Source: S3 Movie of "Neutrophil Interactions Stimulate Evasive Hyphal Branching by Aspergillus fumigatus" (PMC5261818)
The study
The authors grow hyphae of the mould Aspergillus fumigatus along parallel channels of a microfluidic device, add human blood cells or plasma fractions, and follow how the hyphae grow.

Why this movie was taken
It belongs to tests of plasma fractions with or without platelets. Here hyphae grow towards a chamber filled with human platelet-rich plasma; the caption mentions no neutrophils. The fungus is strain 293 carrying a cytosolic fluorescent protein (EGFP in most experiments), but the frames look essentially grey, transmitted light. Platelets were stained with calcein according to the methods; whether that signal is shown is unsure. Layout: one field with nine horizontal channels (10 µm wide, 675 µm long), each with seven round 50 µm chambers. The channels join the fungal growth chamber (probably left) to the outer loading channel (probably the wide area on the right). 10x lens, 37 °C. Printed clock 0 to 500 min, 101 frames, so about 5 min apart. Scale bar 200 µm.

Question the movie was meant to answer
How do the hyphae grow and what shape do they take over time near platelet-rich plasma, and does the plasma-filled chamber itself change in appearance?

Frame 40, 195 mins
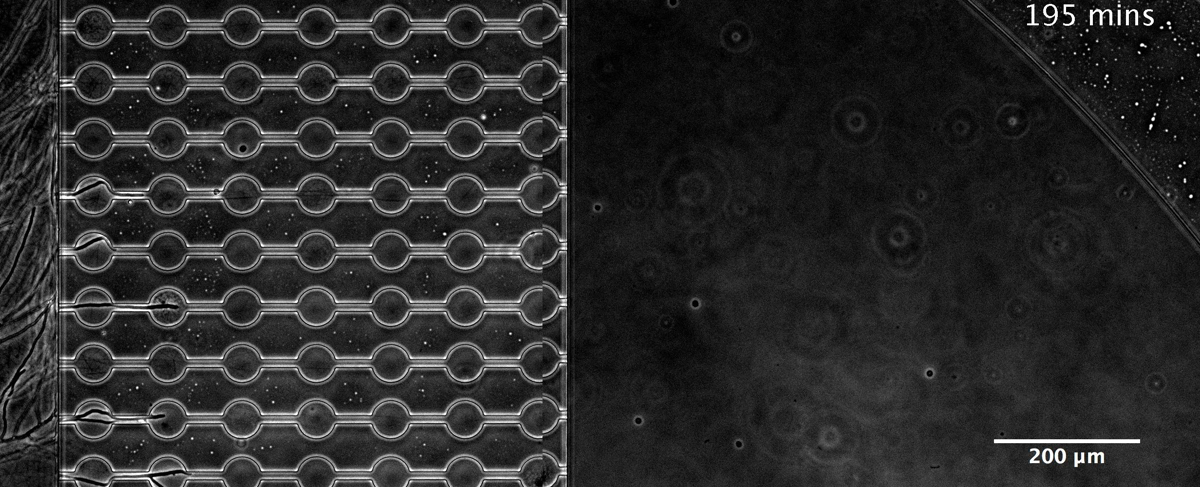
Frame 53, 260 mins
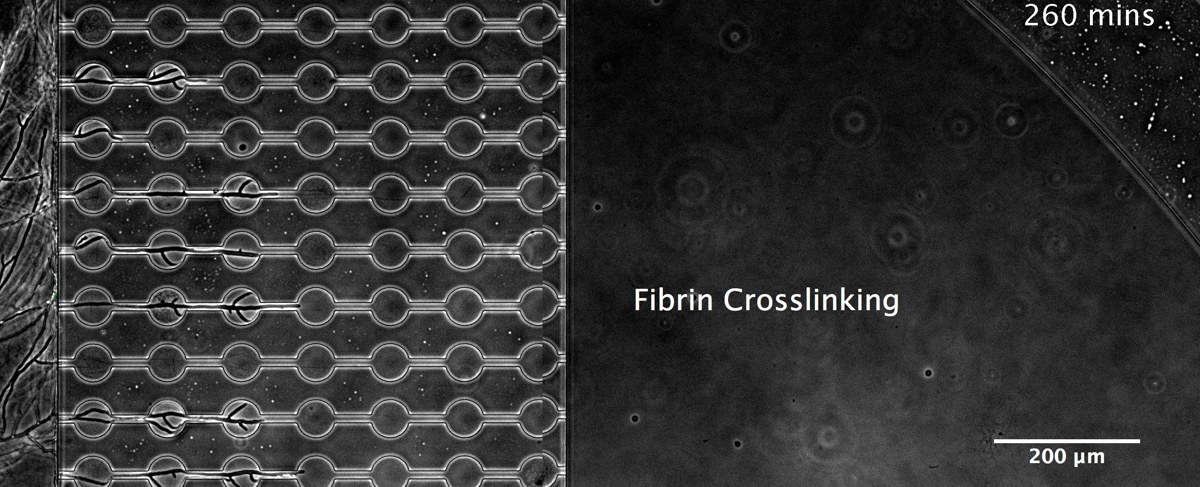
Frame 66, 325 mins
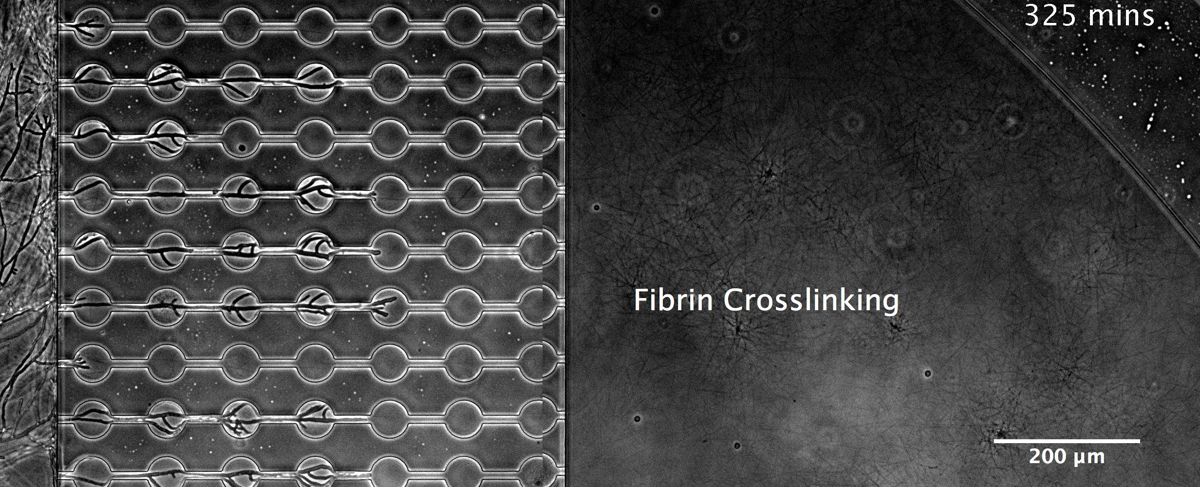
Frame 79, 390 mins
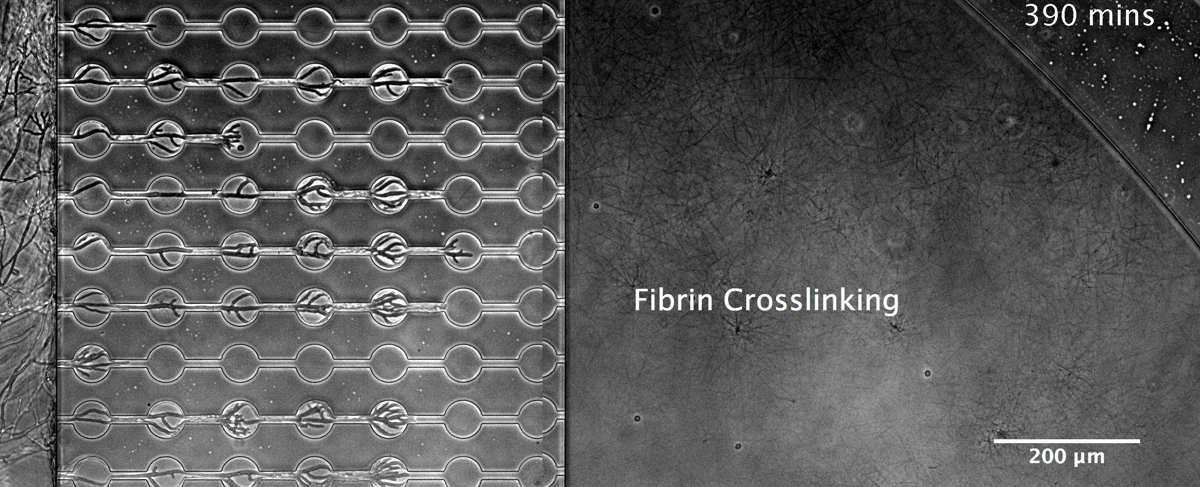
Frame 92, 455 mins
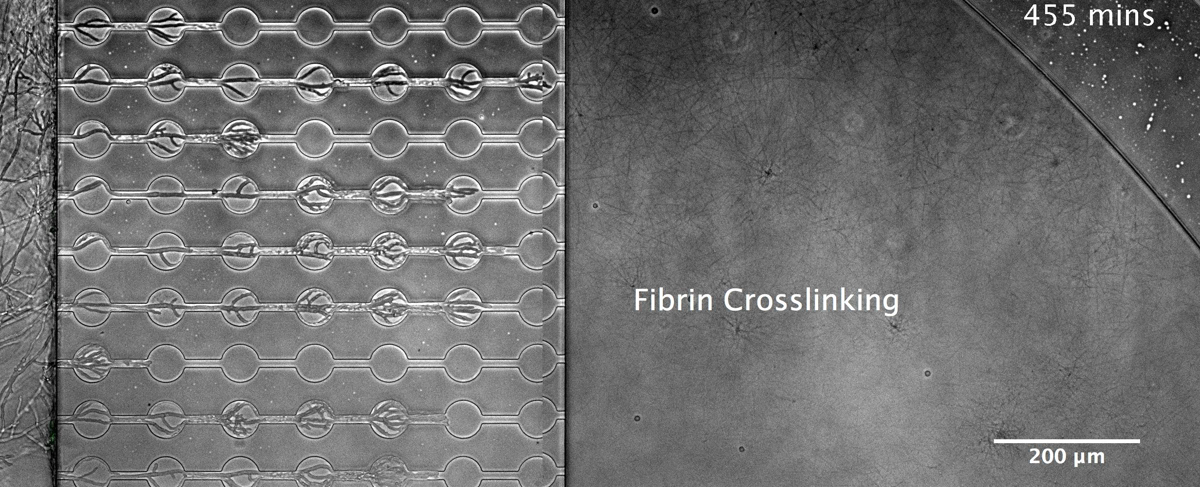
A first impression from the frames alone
Older segments behind the front also start branching again, but only in some channels. My summary assigned the branching switch to growing tips. The frames suggest it is wider. Channel eight's third chamber holds a few clean branches at 255–270 min, after the leader has crossed it. It then fills with short, jagged, knobby branches between about 300 and 370 min. In channel six's first chamber, crossed by a single hypha since about 155 min, extra strands appear at about 325–340 min. The equally old first and second chambers of channels four and five stay almost unchanged. This is the same time window in which leaders and late entrants fan out. A signal reaching whole hyphae, such as a diffusing plasma or clot product, or a colony-wide nutrient or age change, is an inference. Some strands could be followers arriving from the fungal chamber rather than new branches.

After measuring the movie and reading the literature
Late strands are mostly followers, not reawakened hyphae
In the two places where old mould threads seemed to sprout again near plasma, the first new strands come in from behind as later threads, although some small knobs on one older branch could still be true new buds.

What cannot be settled comes first: no plasma-free movie matches this one in time, strands inside necks are not resolved, and only 2 of 4 late bursts in old chambers were accompanied by activity in the neck upstream. So I claim followers for the first new strands of the two named chambers, not for all late growth.

The reader saw old stretches of hypha in channels eight and six apparently branching again and suggested that whole hyphae respond. The new strands are real. In channel eight's third chamber, clean at 260 min, a strand slides out of the lower lip of the upstream neck at 280 and forks at 295-300; another enters at the upper lip at about 300. The neck had been filling since about 245, after branches in chamber two had curved into its entrance, and the kymograph shows a slow second front. A numerical order test in this short neck was unstable and failed its own control, so the case there is visual. The chamber never fell quiet between 235 and 360 min, so nothing was reawakened.

In channel six's first chamber a lone hypha is quiet from 165 min until strands enter from the left at 320-335. Here the unguided test is clear: activity moves rightward from 315 to 442 min (rho 0.96), as the leader did (0.99), while old unchanged stretches in two channels show no order. These are followers from the fungal side.

Across 22 chambers touched by 270 min, 18 had no later burst; a looser threshold leaves 14 of 22. The four bursts are spread over 350-445 min, and at least one coincides with granular change in old hyphae rather than a traced new strand. That argues against a coordinated awakening.

The follower in channel eight forks at about the time a newcomer in channel seven fans and several leaders slow. I infer that growing tips hyperbranch together; the cause is untested here. The paper already reports plasma hyperbranching and slowing, with an unfanned control at 445 min (Fig 5), without discussing followers. Followers also enter crossed chambers in S1, without added plasma.

One part stays open. Knobs on an 80-120 min old branch in channel eight, and a spur in the next chamber, could be true lateral buds; they move outward from the mouth, which suits a creeping tip, but that measurement is approximate. Branching behind the tip is known in other fungi. The observation is partly right, the interpretation unsupported, and the interest low.

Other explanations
1. Lateral buds from older compartments. As cause of the first strands: about 5% in ch6c1, 10-15% in ch8c3 (a lateral born inside the unresolved neck). For the later ch8c3 knobs on an 80-120 min old branch: about 35-40%. For: short outward spurs on its flank and the ch8c4 spur. Against: knobs begin at the mouth and move outward from about 300 to 350 min, as a creeping tip would (rho 0.45, p 0.02; only approximate, since my sampling line lay beside the branch and its band also took in nearby strands).
2. Colony age or nutrient loss as trigger of fanning: not separable here; unfanned control at 445 min in Fig 5A speaks against it.
3. Granular or vacuolar texture mistaken for growth: about 5% for the named chambers, likely for ch5c4 and ch6c4 after 365-425 min.
4. Whole-hypha awakening by a diffusing signal: under 10%; 18 of 22 old chambers have no late burst and the four late bursts are spread over 350-445 min.

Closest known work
Nearest: PMC5261818 (source; passages and Figs 3, 5, 7, S1 opened): plasma hyperbranching and slowing; does not separate leaders, followers and old segments. Left as new: only that followers join in, which is a minor refinement.
PMC7138781 (passages read): subapical compartments carry branches (10-100% of cases by species) and act as backup after apex damage; laser injury, other species, no plasma.
PMC12109565 (passages read): slower growth and more frequent branching in confinement; other species, no plasma.
PMC5519613: abstract opening only, not opened.

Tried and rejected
Dark-pixel arrival maps: dominated by wall contrast. Claim that every late burst follows neck activity: failed, 2 of 4. Order test in the channel 8 neck: unreliable, its own control failed. Simultaneous awakening of old chambers: not found. Ch5c4 as another reawakening: mainly granular texture in existing hyphae, no distinct new strand traced.

